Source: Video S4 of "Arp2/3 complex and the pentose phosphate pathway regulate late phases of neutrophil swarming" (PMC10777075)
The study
The authors adapt a swarming-on-a-chip assay, in which neutrophils gather on printed patterns of heat-killed Staphylococcus aureus (HKSA) particles on thin glass coverslips, for confocal microscopy. They use it to look inside single cells of dense clusters and to test inhibitors.

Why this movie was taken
Mitochondria serve as the test case for imaging subcellular structures in crowding cells. Living primary mouse bone-marrow neutrophils express membrane-tagged tdTomato (yellow, cell outlines) and are stained with MitoTracker Green (magenta, mitochondria). HKSA particles are not assigned a colour in this movie. After a title card, two parts are shown one after the other: first untreated cells, then cells given Myls22 (50 µM, added directly before the swarming experiment), an inhibitor of OPA1, a key regulator of inner mitochondrial membrane fusion. Each frame is a single confocal z-plane, about 4.7 s apart in the first part and 5.0 s in the second. The clock is min:s and reads 1:39 in the last frame. Scale bar 3 µm in the last frame.

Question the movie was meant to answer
Can the shape and movement of mitochondria be resolved in individual crowding neutrophils, and do they differ between untreated and Myls22-treated cells?

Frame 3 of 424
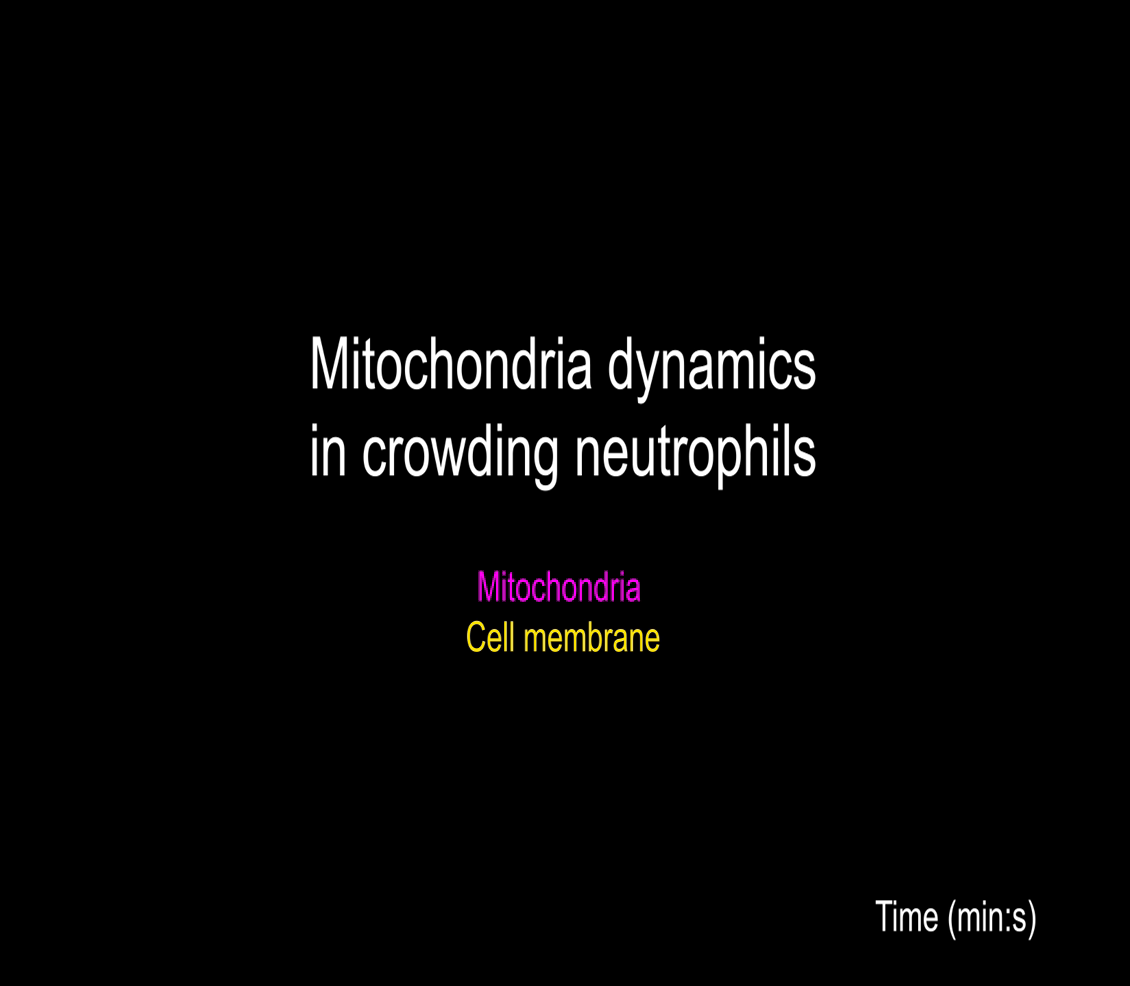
Mouse neutrophils that meet a cluster of bacteria gather into a swarm: the first cells to sense the target release attractants, known from other work to include leukotriene B4 (PMC9576560), which recruit more cells until they pack tightly together. Here the printed heat-killed S. aureus particles stand in for the infection. Membrane-tagged tdTomato marks each neutrophil's boundary, so MitoTracker Green signal can be assigned to one cell even where neighbours press together.

Neutrophils have relatively few mitochondria and make most of their ATP by glycolysis. In other studies, though, their mitochondria form tubular networks and support motility (PMC5897731), partly by supplying ATP that is released and signals back to the cell. Mitochondrial shape reflects the balance of fission and fusion: mitofusins join outer membranes, and OPA1 joins inner membranes and maintains cristae. Mouse neutrophils lacking OPA1 have fragmented mitochondria, and also fail to build a microtubule network when activated (PMC6063938). Blocking OPA1 with Myls22 would therefore be expected to favour shorter mitochondria and might also disturb their transport; how far either goes depends on how long the drug has acted. Any motion must be separated from that of the crawling cell carrying them.

No cells are shown yet; this title card only names the two labels and the clock format. The state of the swarm, and whether the mitochondria are elongated or fragmented, therefore remains open until the untreated cells appear.

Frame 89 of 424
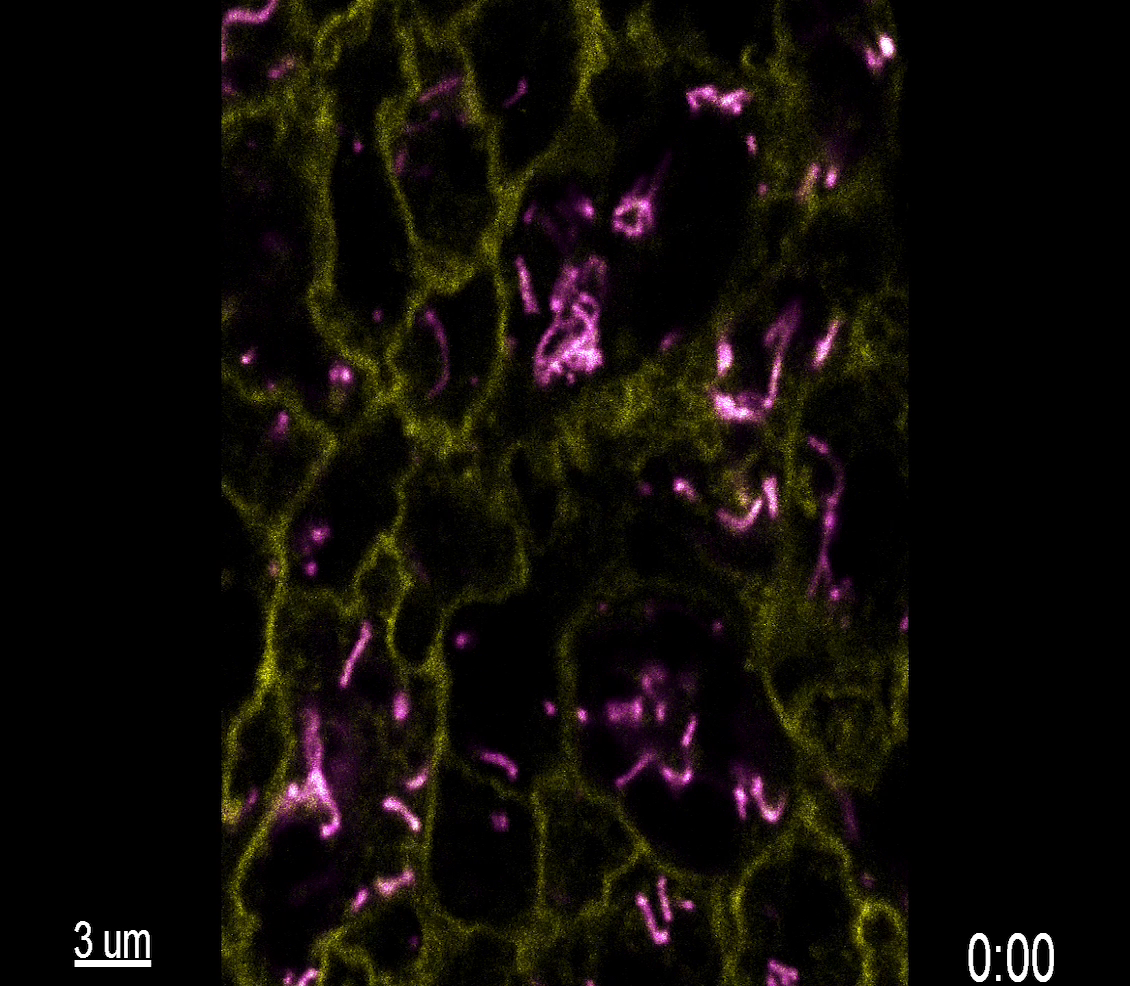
The untreated neutrophils are already densely crowded at the start of this sequence. Their tdTomato-marked membranes meet along shared borders, moulding many cells into angular and some into elongated shapes; the picture is stretched about 1.4-fold lengthwise, so cells look slimmer than they are and lengths given here allow for that. Broader, hazy membrane patches are probably folds or overlapping edges cut obliquely by the optical section.

Inside them, many mitochondria are thin, curved tubules, some up to about 4 µm long, and one cell holds a looped, tangled cluster. This suggests that fusion keeps pace with fission well enough to maintain extended organelles in crowded cells. Short rods and dots are also present, but a single plane cannot tell true fragments from tubules passing through it. The mitochondria occupy only small parts of each cell, fitting the sparse content noted earlier; nuclear lobes and granules, both unlabelled, probably fill much of the dark space, and some tubules may bend around lobes.

This is the 0:00 baseline, so shape can be read but motion, fusion and fission cannot yet.

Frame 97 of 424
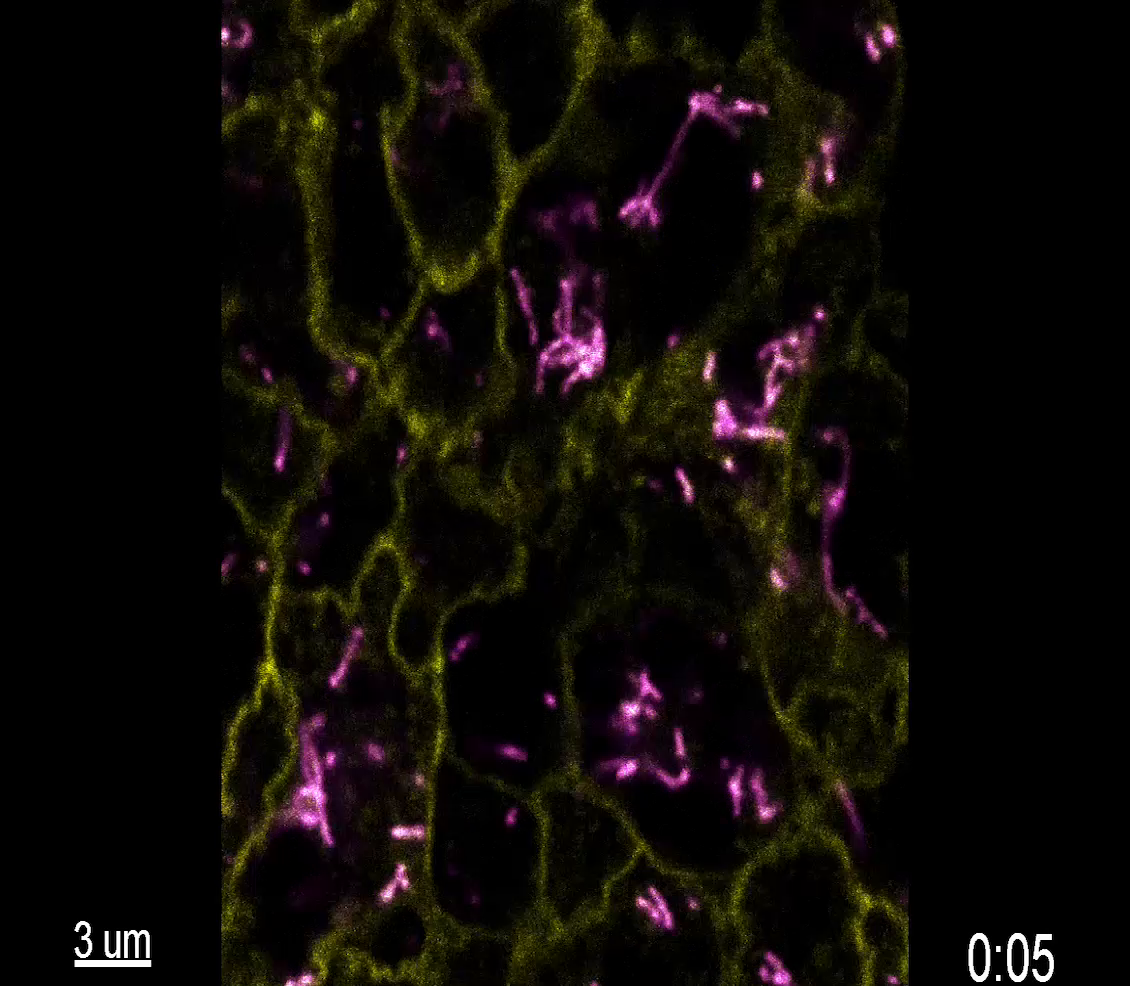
Mitochondria are being rearranged inside the untreated neutrophils within about 5 s, while many cell borders, especially those of the lower cells, barely move. Whole-cell crawling or a focus shift therefore cannot easily explain all of the change. In one large cell, the looped tangle has opened into several prongs, and a nearby ring has become a splayed cluster. A straight tubule, about 3 µm long, now links that cluster to another clump. The ring already had a faint tail pointing that way, so an existing tubule has probably tilted into the section; new fusion is not required.

In a neighbouring cell, a long mitochondrion is now visible farther along its lower end, whereas a curved one elsewhere has largely left the plane. Motor transport along microtubules and cytoplasmic flow driven by actomyosin could both bend and shift these organelles at this speed. Their persistent tubular form still suggests a well-fused population, but these two time points show movement more securely than fission or fusion.

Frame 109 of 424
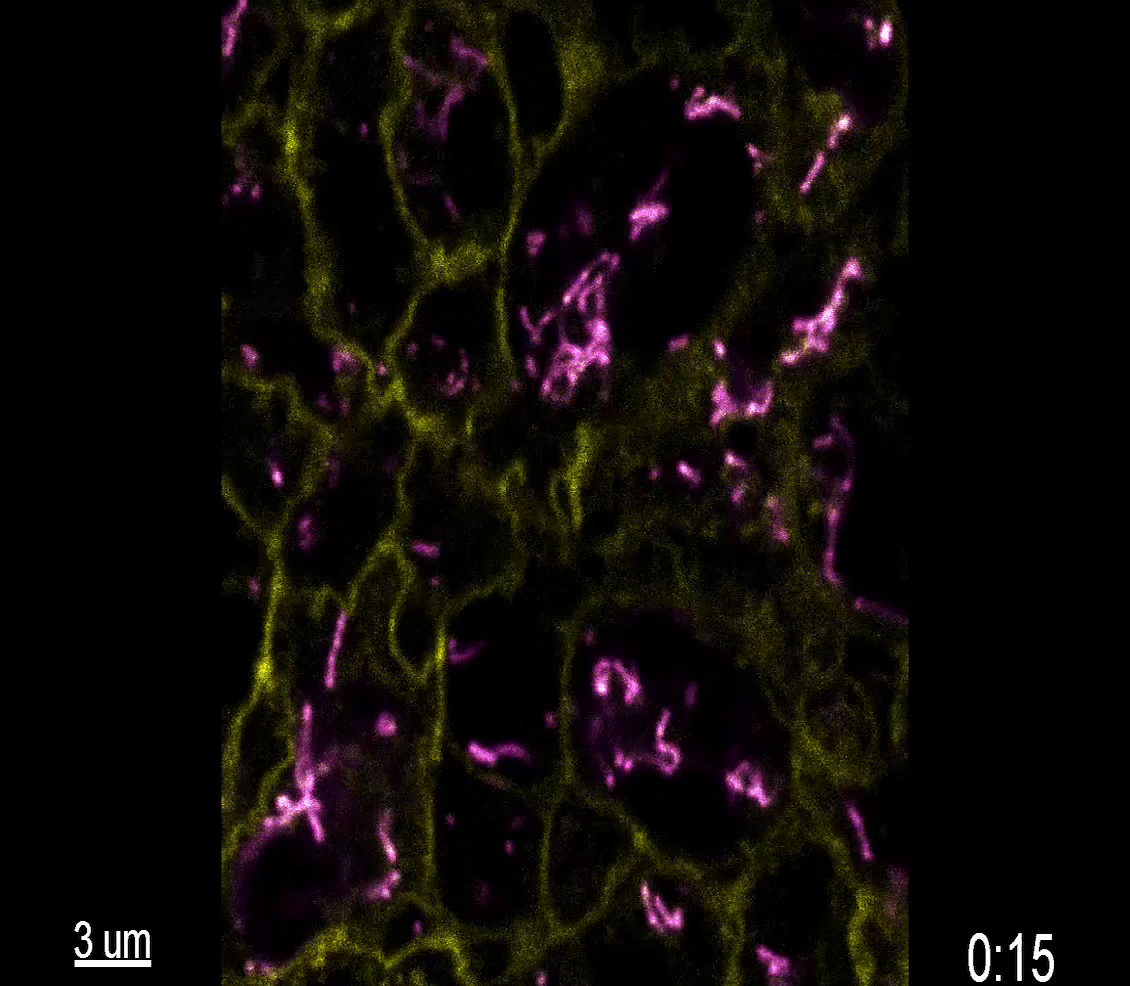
The untreated neutrophils keep reshaping their mitochondria every few seconds, and connections between clusters can last only a time point or two in the section. The straight tubule joining two clumps in the large upper cell persists at 0:10 but is gone by 0:15, leaving a faint tail that points along its old path. That fits an existing tubule tilting out of the section, although fission is possible. Nearby, angular pieces align into a strand about 6 µm long at 0:10, then appear as a rod and a cup-shaped piece separated by a narrow gap. This could be a fission event or a bend leaving the plane.

The pronged tangle has become looped again, so individual tubules are flexible rather than fixed. Upper cells shift their borders and bring more mitochondria into focus, so cell movement contributes there. Several lower borders stay nearly still while mitochondria inside bend and hook, which points to internal forces, probably cytoplasmic flow or motor pulling. The population remains largely tubular.

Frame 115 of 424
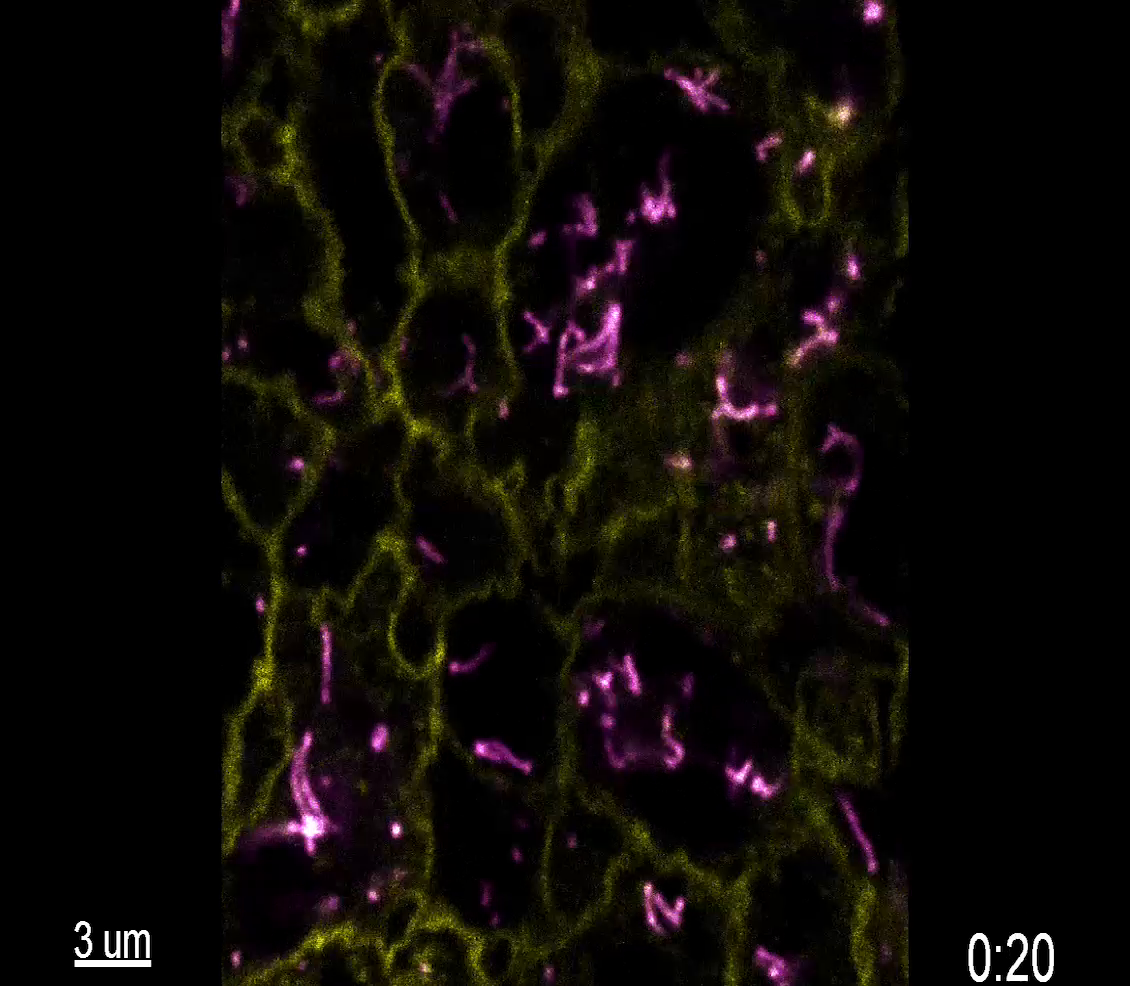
The untreated neutrophils keep refolding their mitochondria without clear signs of widespread fragmentation. In the large upper cell, the looped tangle becomes an angular frame of tubules with a broken chain of short pieces beside it, while the compact clump nearby sprouts prongs. So many apparent breaks within 5 s are more easily explained by tubules bending through the section than by many simultaneous fissions, though individual cuts cannot be excluded.

Other cells retain recognisable mitochondria. A roughly 2 µm rod shifts by about half a micrometre and straightens next to an almost stationary membrane, so it moves relative to its own cell's border; this slow displacement fits cytoplasmic flow or intermittent motor pulling. A longer, curved mitochondrion also survives with its upper end looped.

Near the upper edge, a membrane loop appears where a straight tubule has been reduced to dots. There, a protrusion or shifting cell edge has probably changed what lies in the plane.

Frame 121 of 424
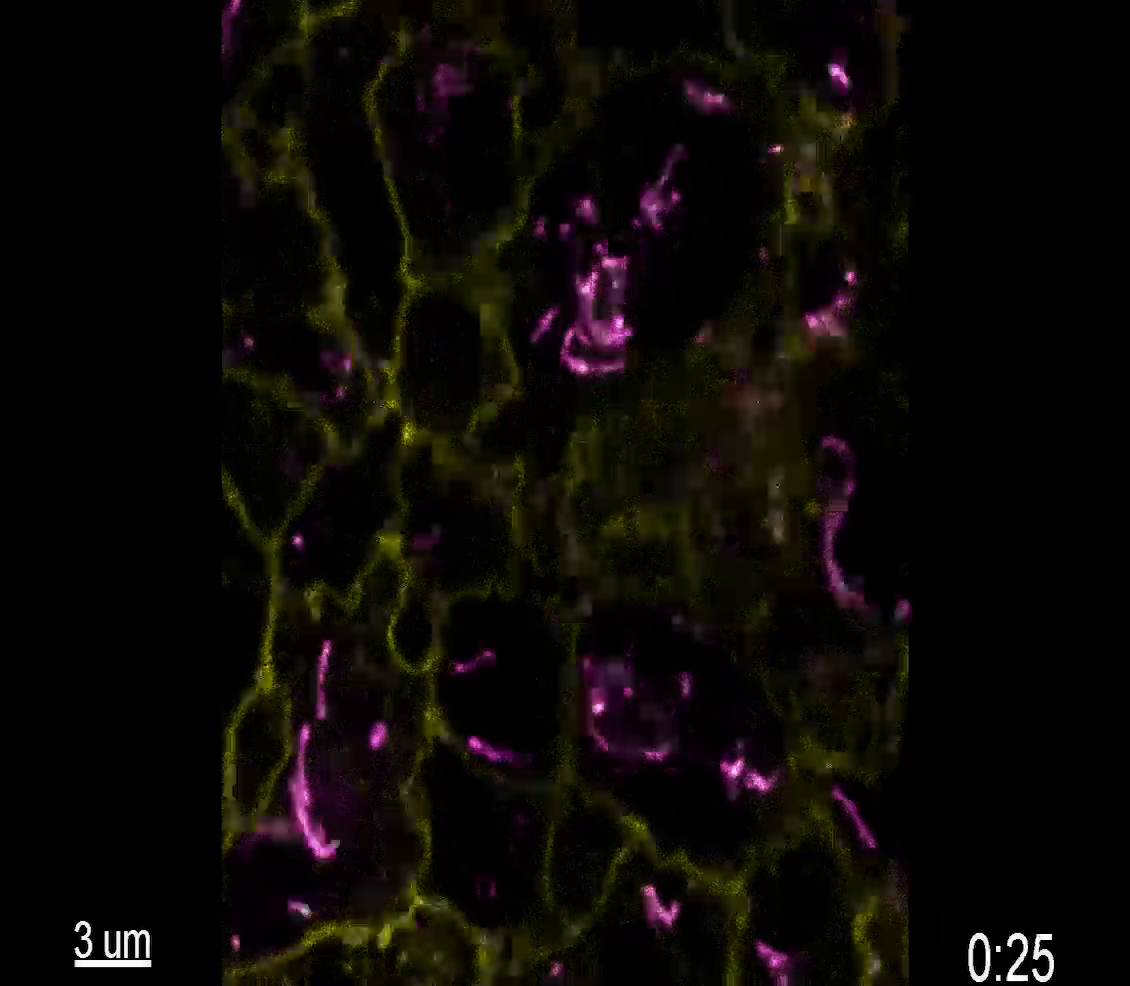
The untreated neutrophils keep most of their long mitochondria intact while folding and sliding them, which strengthens the case for flexible tubules over fragmentation. In the large upper cell, the angular frame and the broken chain beside it give way to a compact basket of curved tubules, as expected if the pieces belonged to a folded cluster moving through the section.

In a lower cell, the roughly 2 µm rod slides about 0.4 µm lengthwise, closing most of its gap to a longer mitochondrion while the nearby cell border hardly moves. Microtubule motors or cytoplasmic flow could do this. End-to-end contact might allow fusion, but none is seen. The longer mitochondrion, previously doubled and crossed at its base, is now a single hooked tubule just under 4 µm long, so its crossing partner has probably moved out of plane. Another keeps its looped end and S-shaped body.

Beside the large cell, the cup-shaped mitochondrion fades to a haze within the folded membrane, so it has probably sunk out of the section. Other faint details are smeared by compression at the first instant of this time point and cannot be read as loss.

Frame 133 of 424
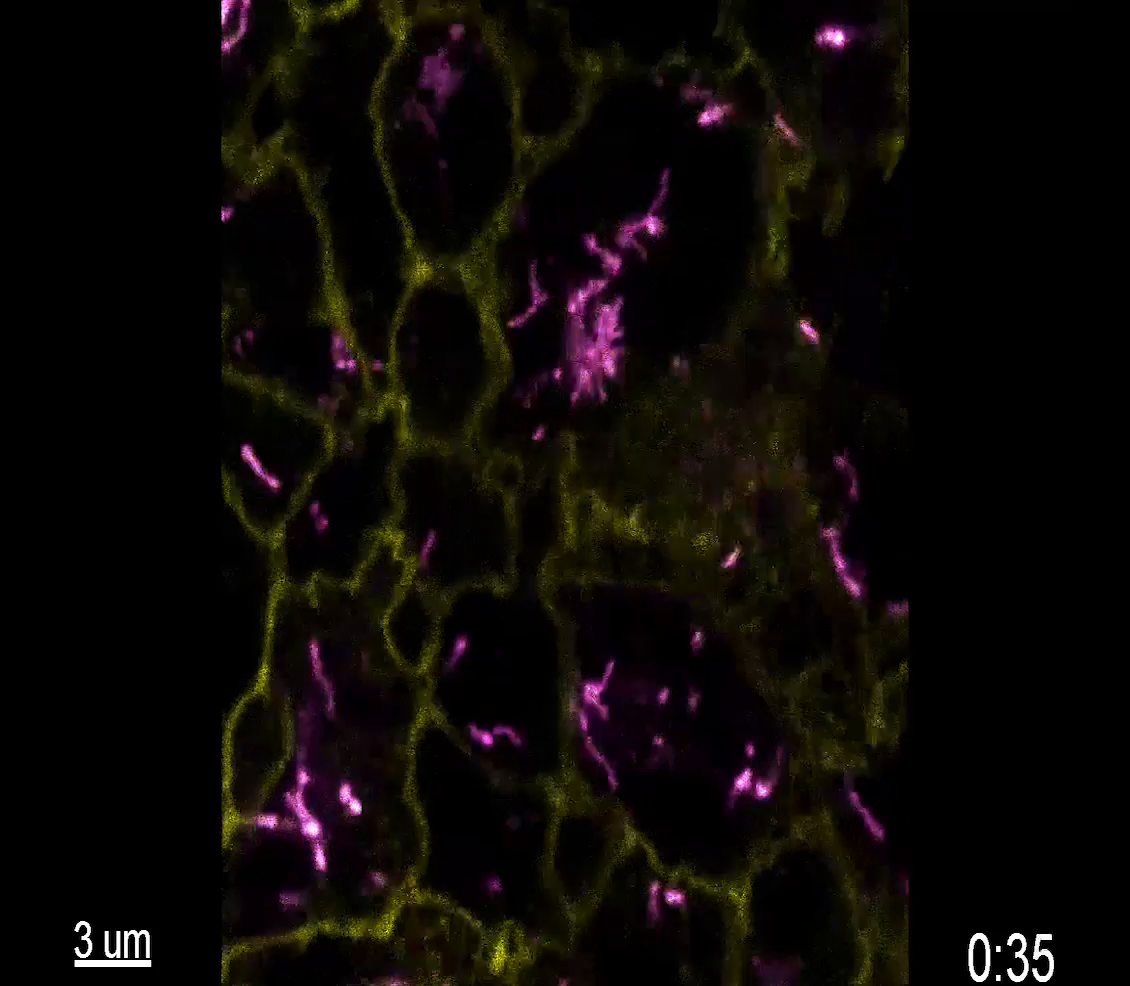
The untreated neutrophils keep cycling their mitochondria through new shapes, and separate clusters now come to look joined. In the large upper cell, the basket becomes a ladder-like frame at 0:30 and a dense, bushy cluster at 0:35. A zigzag strand now runs from it to the neighbouring clump, across a gap where only scattered pieces lay before. Fusion could do this, but a flexible tubule bending into the section is simpler. On the clump's far side, where the straight link was lost at 0:15, a short tail still points along the old path toward the clump at the cell edge without reaching it.

In the lower cell, a short tubule crosses the base of the long mitochondrion again, supporting the idea that its partner had only left the plane. The long one is kinked, and its upper part has faded to haze, as expected if it tilted out of focus.

The S-shaped mitochondrion, continuous at 0:30, now appears as two pieces about 1 µm apart, so it is a candidate for fission if the gap persists. Many nearby membranes hardly move, again pointing to forces inside the cells.

